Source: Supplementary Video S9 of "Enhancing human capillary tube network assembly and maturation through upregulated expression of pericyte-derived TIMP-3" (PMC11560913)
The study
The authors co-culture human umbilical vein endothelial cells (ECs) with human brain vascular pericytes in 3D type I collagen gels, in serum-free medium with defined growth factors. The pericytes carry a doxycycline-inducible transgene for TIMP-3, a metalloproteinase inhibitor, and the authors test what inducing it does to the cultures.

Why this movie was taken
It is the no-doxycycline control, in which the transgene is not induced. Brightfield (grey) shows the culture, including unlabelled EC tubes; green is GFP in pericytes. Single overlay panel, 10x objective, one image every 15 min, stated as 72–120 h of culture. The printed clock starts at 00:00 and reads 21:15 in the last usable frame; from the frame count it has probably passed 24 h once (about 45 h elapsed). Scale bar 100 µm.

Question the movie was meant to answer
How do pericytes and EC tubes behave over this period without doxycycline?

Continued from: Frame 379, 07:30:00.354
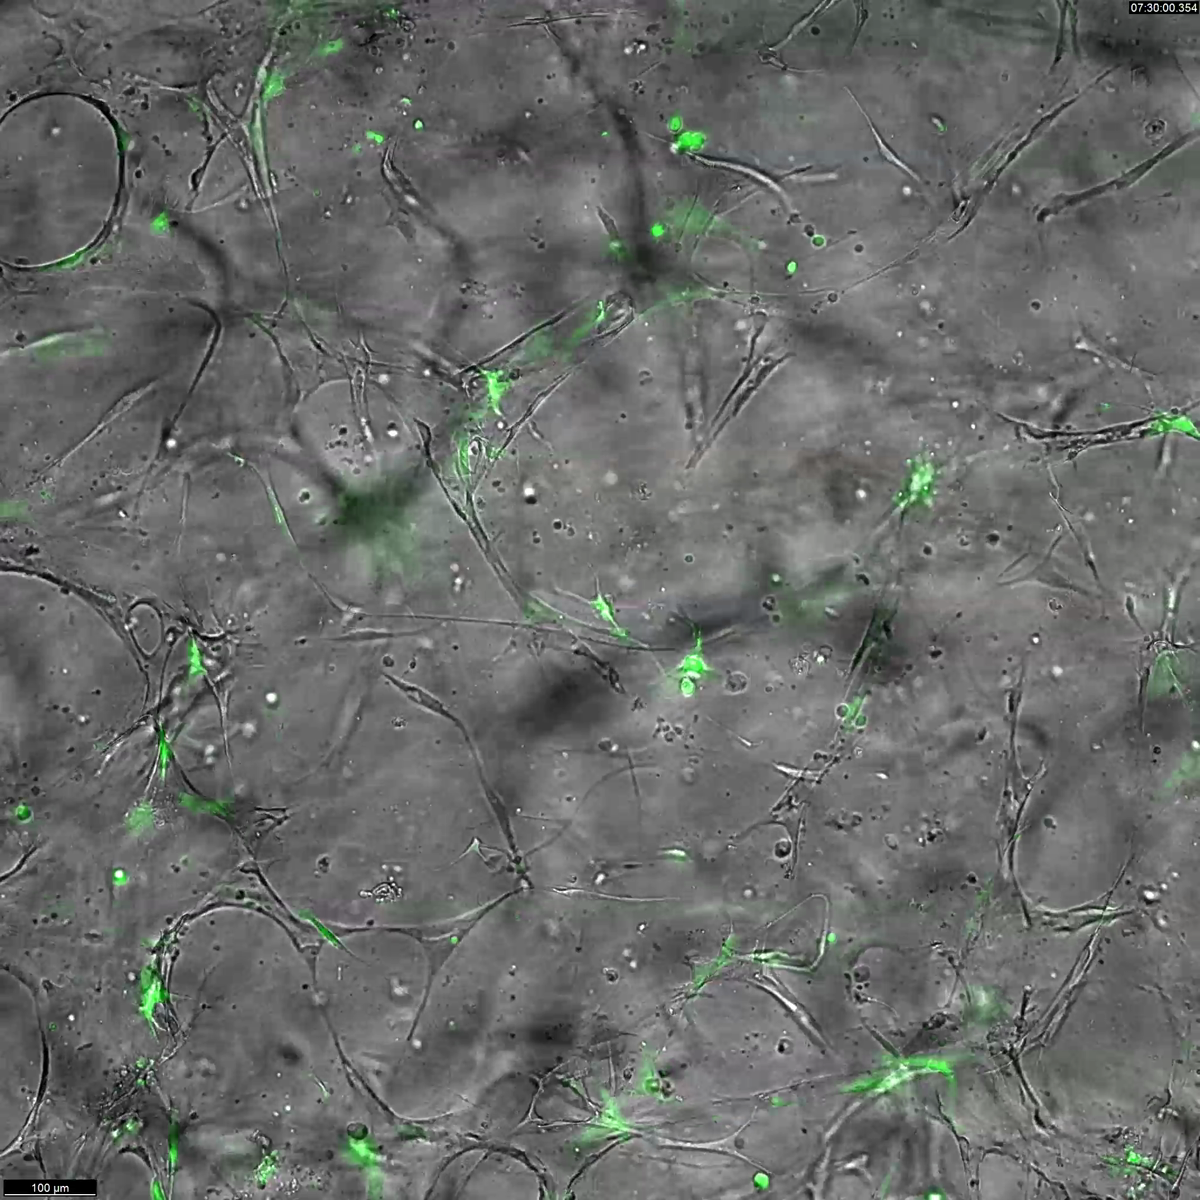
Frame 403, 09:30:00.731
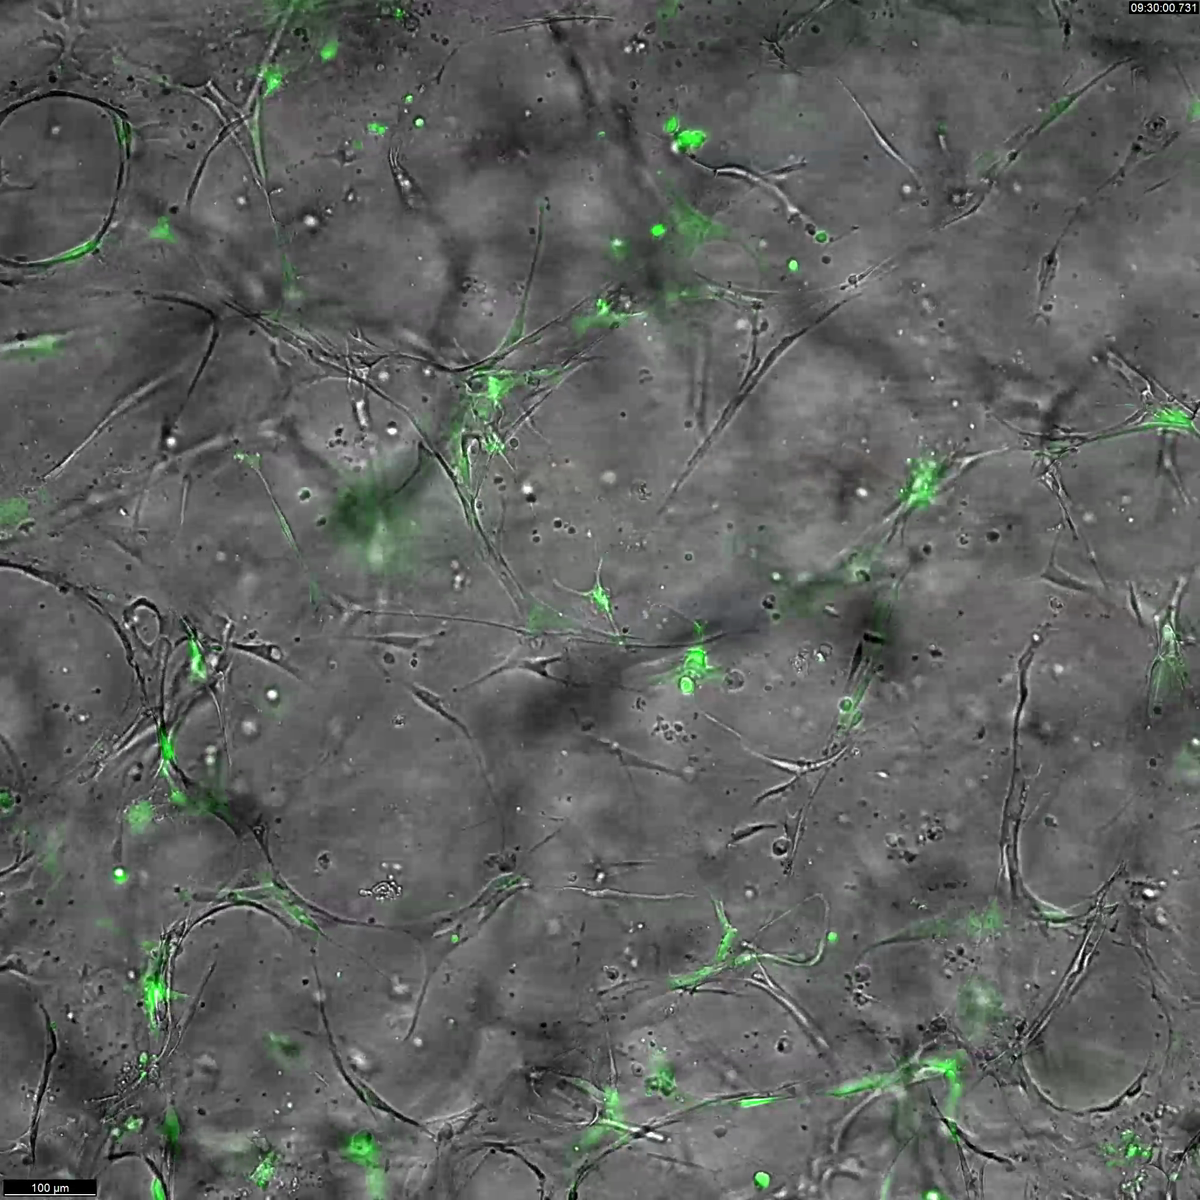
The pericytes are moving through the gel and making contact while the ECs keep adding links. Above the short branch near the lower tube, a small GFP-positive cell first swings round, then travels about 60 µm in the first hour. It slows as it nears the branched pericyte there, and by the end their GFP meets end to end. This fits adhesive crawling along a matrix track, halted by contact.

On the lower tube, the GFP tail is visible again and reaches farther along the wall, so its earlier fading was probably focus. A gap now separates its tip, perhaps a second pericyte.

At the base of the right-hand descending tube, EC pieces become one curved strand with a pointed tip, a likely sprout or link. The left-hand hub's strand again looks continuous to the central tube's head, but the left-central branch fades toward its three-way hub; a late focus shift clouds both. The spiky pericyte has barely moved.

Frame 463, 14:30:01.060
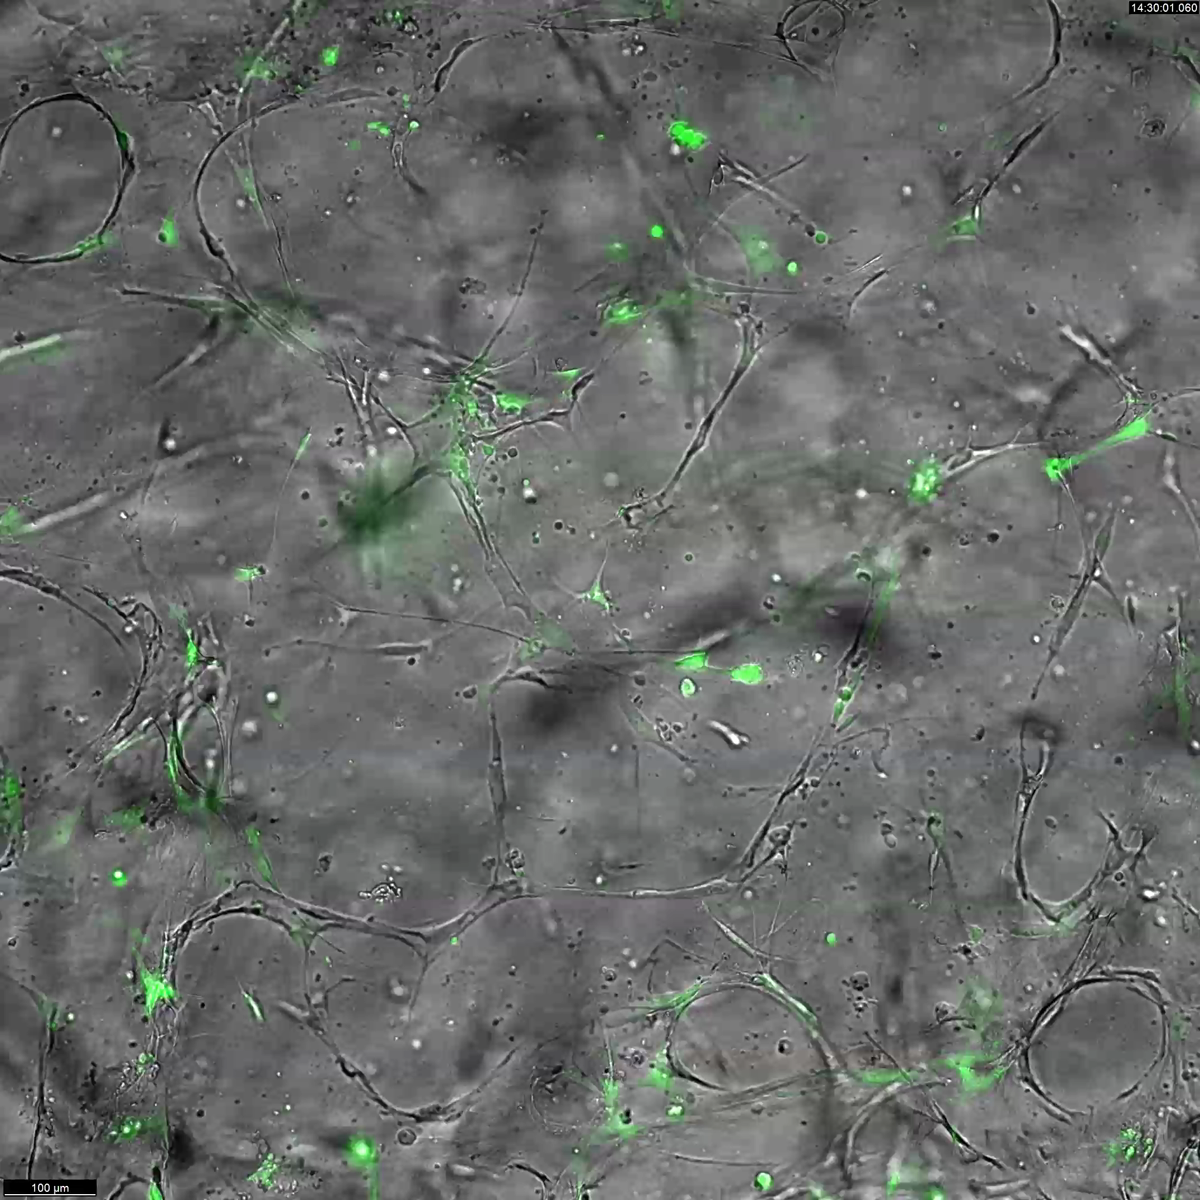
The ECs spend these five hours closing loops, the strongest run of link-building so far. A strand joins the lower-left tube up toward the old central tube within about two hours. Later, a second route runs along the lower side and up to the descending branch, outlining a large polygon. At lower right, an open arch closes into a ring within about two hours, and another ring forms beside the lower tube, with pericyte GFP along parts of its wall. Facing tips probably joined, and tension may then round the loops; depth overlap could mimic some joins.

Other links are brief. The two strands toward the upper loop thin and break, so they lasted only hours, and a strand that climbs to the right-hand hub within about two hours parts again by the end. A short EC sprout later emerges beside the central tube's head, where pericyte processes had already extended. The free central branch thickens and ends in a blunt, splayed tip.

At the right-hand hub, a pericyte stretches roughly 100 µm along the tube onto the junction. The spiky pericyte sends a GFP-filled process to a round body about 60 µm away, where a second bright mass gathers; it is leaving its old site but has not joined a tube.

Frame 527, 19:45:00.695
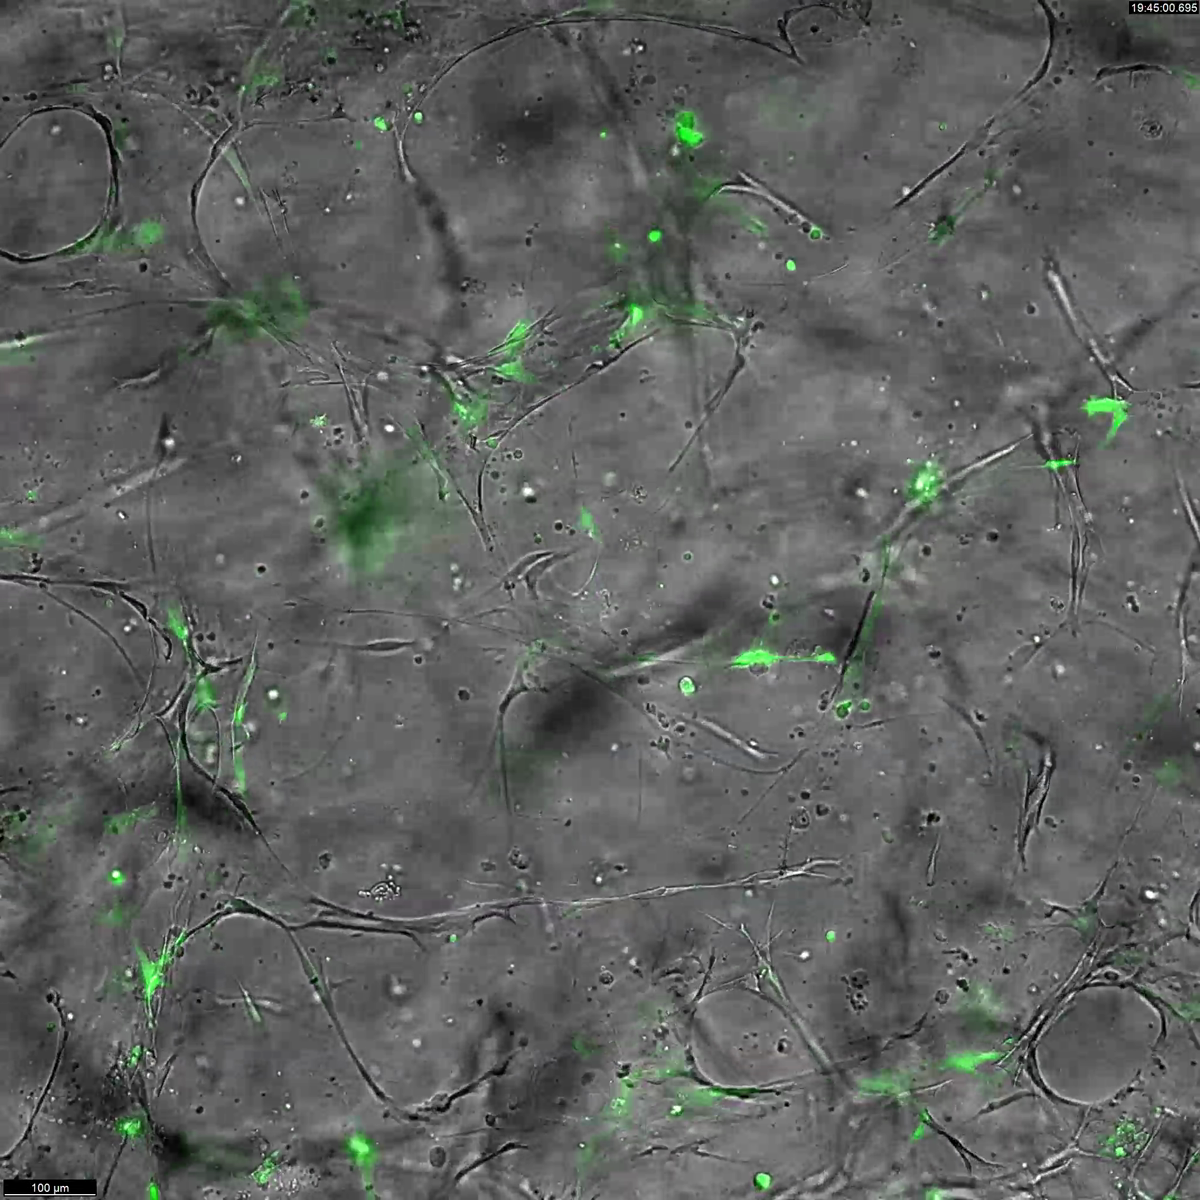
The ECs are again trading links, and the largest loop built earlier does not last, although both rings persist. The large polygon loses its right side early, leaving its lower strand with a free end; its left side later thins and no longer visibly reaches that strand. The open U-shaped loop at right also shrinks to a short stub. The free central branch first pushes its tip roughly 80–100 µm in about two hours, reaching a small pericyte in the gel. It then thins and parts, leaving a curved tip segment beside that cell, consistent with contractile pull breaking weak junctions; focus may hide thin remnants. The central tube also withdraws from its lower junction.

One route is rebuilt: the short sprout beside that tube's head lengthens into a strand reaching the upper loop, with pericytes near both ends. The spiky pericyte's GFP empties from its old site, collects around the second body and flattens into a strip pointing toward the right-hand descending tube, its centre shifting roughly 60 µm. This fits one cell hauling its body along its own process, though two cells are possible. In related work, pericyte movement through collagen needs MT-type metalloproteinases [PMC9441561]. At the right-hand hub, a pericyte's long arm thins and parts, leaving a small GFP strip, so its coverage was temporary.

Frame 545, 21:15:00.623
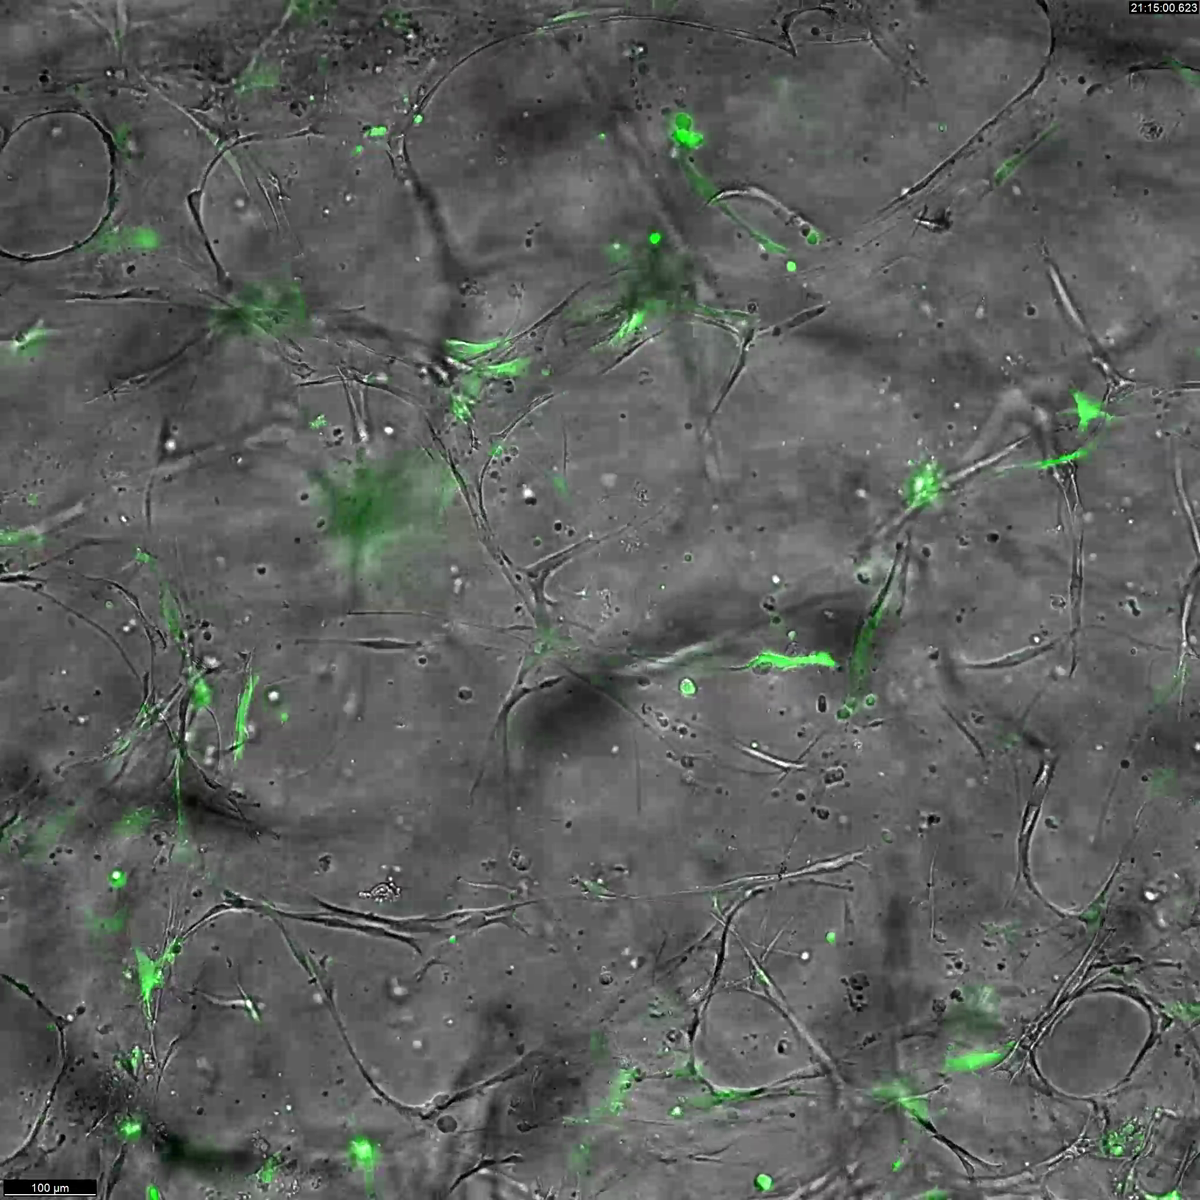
The ECs end the movie rebuilding links lost earlier. The stub left by the right-hand U-shaped loop and the top of the lower-right ring become joined by a curved strand within the first 15 minutes, and the join then holds. The central tube lines up again with its lower junction through the free curved segment. The ring beside the lower tube also sends a strand up to the polygon's lower strand, which has itself thinned in the middle. The first join is too fast for a sprout cutting fresh collagen, so ECs probably reuse an existing tunnel or a thin strand already lay there; in related work ECs move through such tunnels without MT1-MMP [PMC9441561]. Depth overlap could mimic joins.

The pericytes are still redistributing. One at the upper right leaves a ragged, GFP-negative body within about 15 minutes and glides roughly 80–100 µm along the nearby tube. At the right-hand hub, a pericyte briefly extends an arc to the small strip of GFP, then turns compact and star-shaped as that strip roughly doubles in length. The former spiky pericyte's strip creeps another 20 µm toward the right-hand descending tube.

Without doxycycline, then, pericytes stay motile and coverage remains patchy, while EC links repeatedly form, fail and re-form. This movie alone cannot show how extra TIMP-3 would change that.

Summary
ECs build and rebuild tubes in collagen, probably by local proteolysis and by reusing tunnels already cut, while pericytes crawl over them by adhesion and contraction. At 00:00 (about 72 h of culture), the ECs already form a branched network, with many tubes apparently open and pericyte coverage patchy. By 02:30, pericytes are sliding along tubes while EC tips extend and other links withdraw. ECs then repeatedly exchange connections, and several apparent anastomoses later separate, one after about seven hours.

After 19:15 the central tube thins and breaks; round bodies along its former path may mean that some ECs died. The clock then passes 24 h. On this second pass, ECs close several loops between 09:30 and 14:30, lose the largest by 19:45 while two rings persist, and rebuild some links by 21:15. The final network looks sparser and has fewer clearly double-walled tubes than the first, although focus and depth exaggerate the difference. GFP-positive pericytes remain motile throughout, apart from a few that hardly move. Even the spiky gel pericyte, stationary for most of the first day, later shifts in two bouts without clearly joining a tube.

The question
The movie answers this partly. Without doxycycline, pericytes stretch, contract and migrate along tubes, but their coverage neither becomes continuous nor reliably prevents loss of links. EC tubes stay dynamic: segments grow, join, detach and regress. Comparing 00:00, 07:30 and 19:15 shows early rewiring followed by damage around the central tube; second-pass 07:00 and 21:15 show its fragmentation and the partial rebuilding elsewhere. The intervals ending at 02:30 and 13:45 best show motility and link failure. Focus shifts, one field and the lack of lumen or junction markers leave net regression uncertain. In the matching plus-doxycycline movie, images one hour apart stay much more alike (drift-corrected brightfield correlation about 0.79, against 0.44 here), which fits slower remodelling when TIMP-3 is induced. That is one field each, and differences in focus and contrast contribute, so replicates are needed.

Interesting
First, a smooth EC ring at the upper left, already an arc at the start, persists to the end while its height falls from roughly 240 to 160 µm. The lower-right ring also tightens after closing, from about 150 to 120 µm. Tension, perhaps partly from pericytes, may tighten closed loops. I am fairly sure of the shrinkage, less of the cause. Laser-cutting a ring, inhibiting myosin or tracking beads in the gel would test it.

Second, the ragged pericyte on the tube beside the right-hand hub barely moves for 45 h, and that tube persists while neighbours crawl. It could be firmly anchored, or dying. The lack of movement is clear; a stabilising role is speculative. Viability dyes and single-cell ablation could separate these.

Third, ECs rebuild lost links within hours, often along old routes, as at the left-central branch by second-pass 06:15. They may reuse matrix tunnels, in which ECs can move without MT1-MMP [PMC9441561], or basement-membrane sleeves like those that guide vessel regrowth in tumours [PMC3655287]; in the cornea, however, revascularisation favoured new sprouts over abandoned vessels [PMC6863948]. I am moderately confident, since focus can mimic breaks. Labelled collagen, collagen IV staining and 3D imaging, with MT1-MMP inhibited after retraction, would test it.

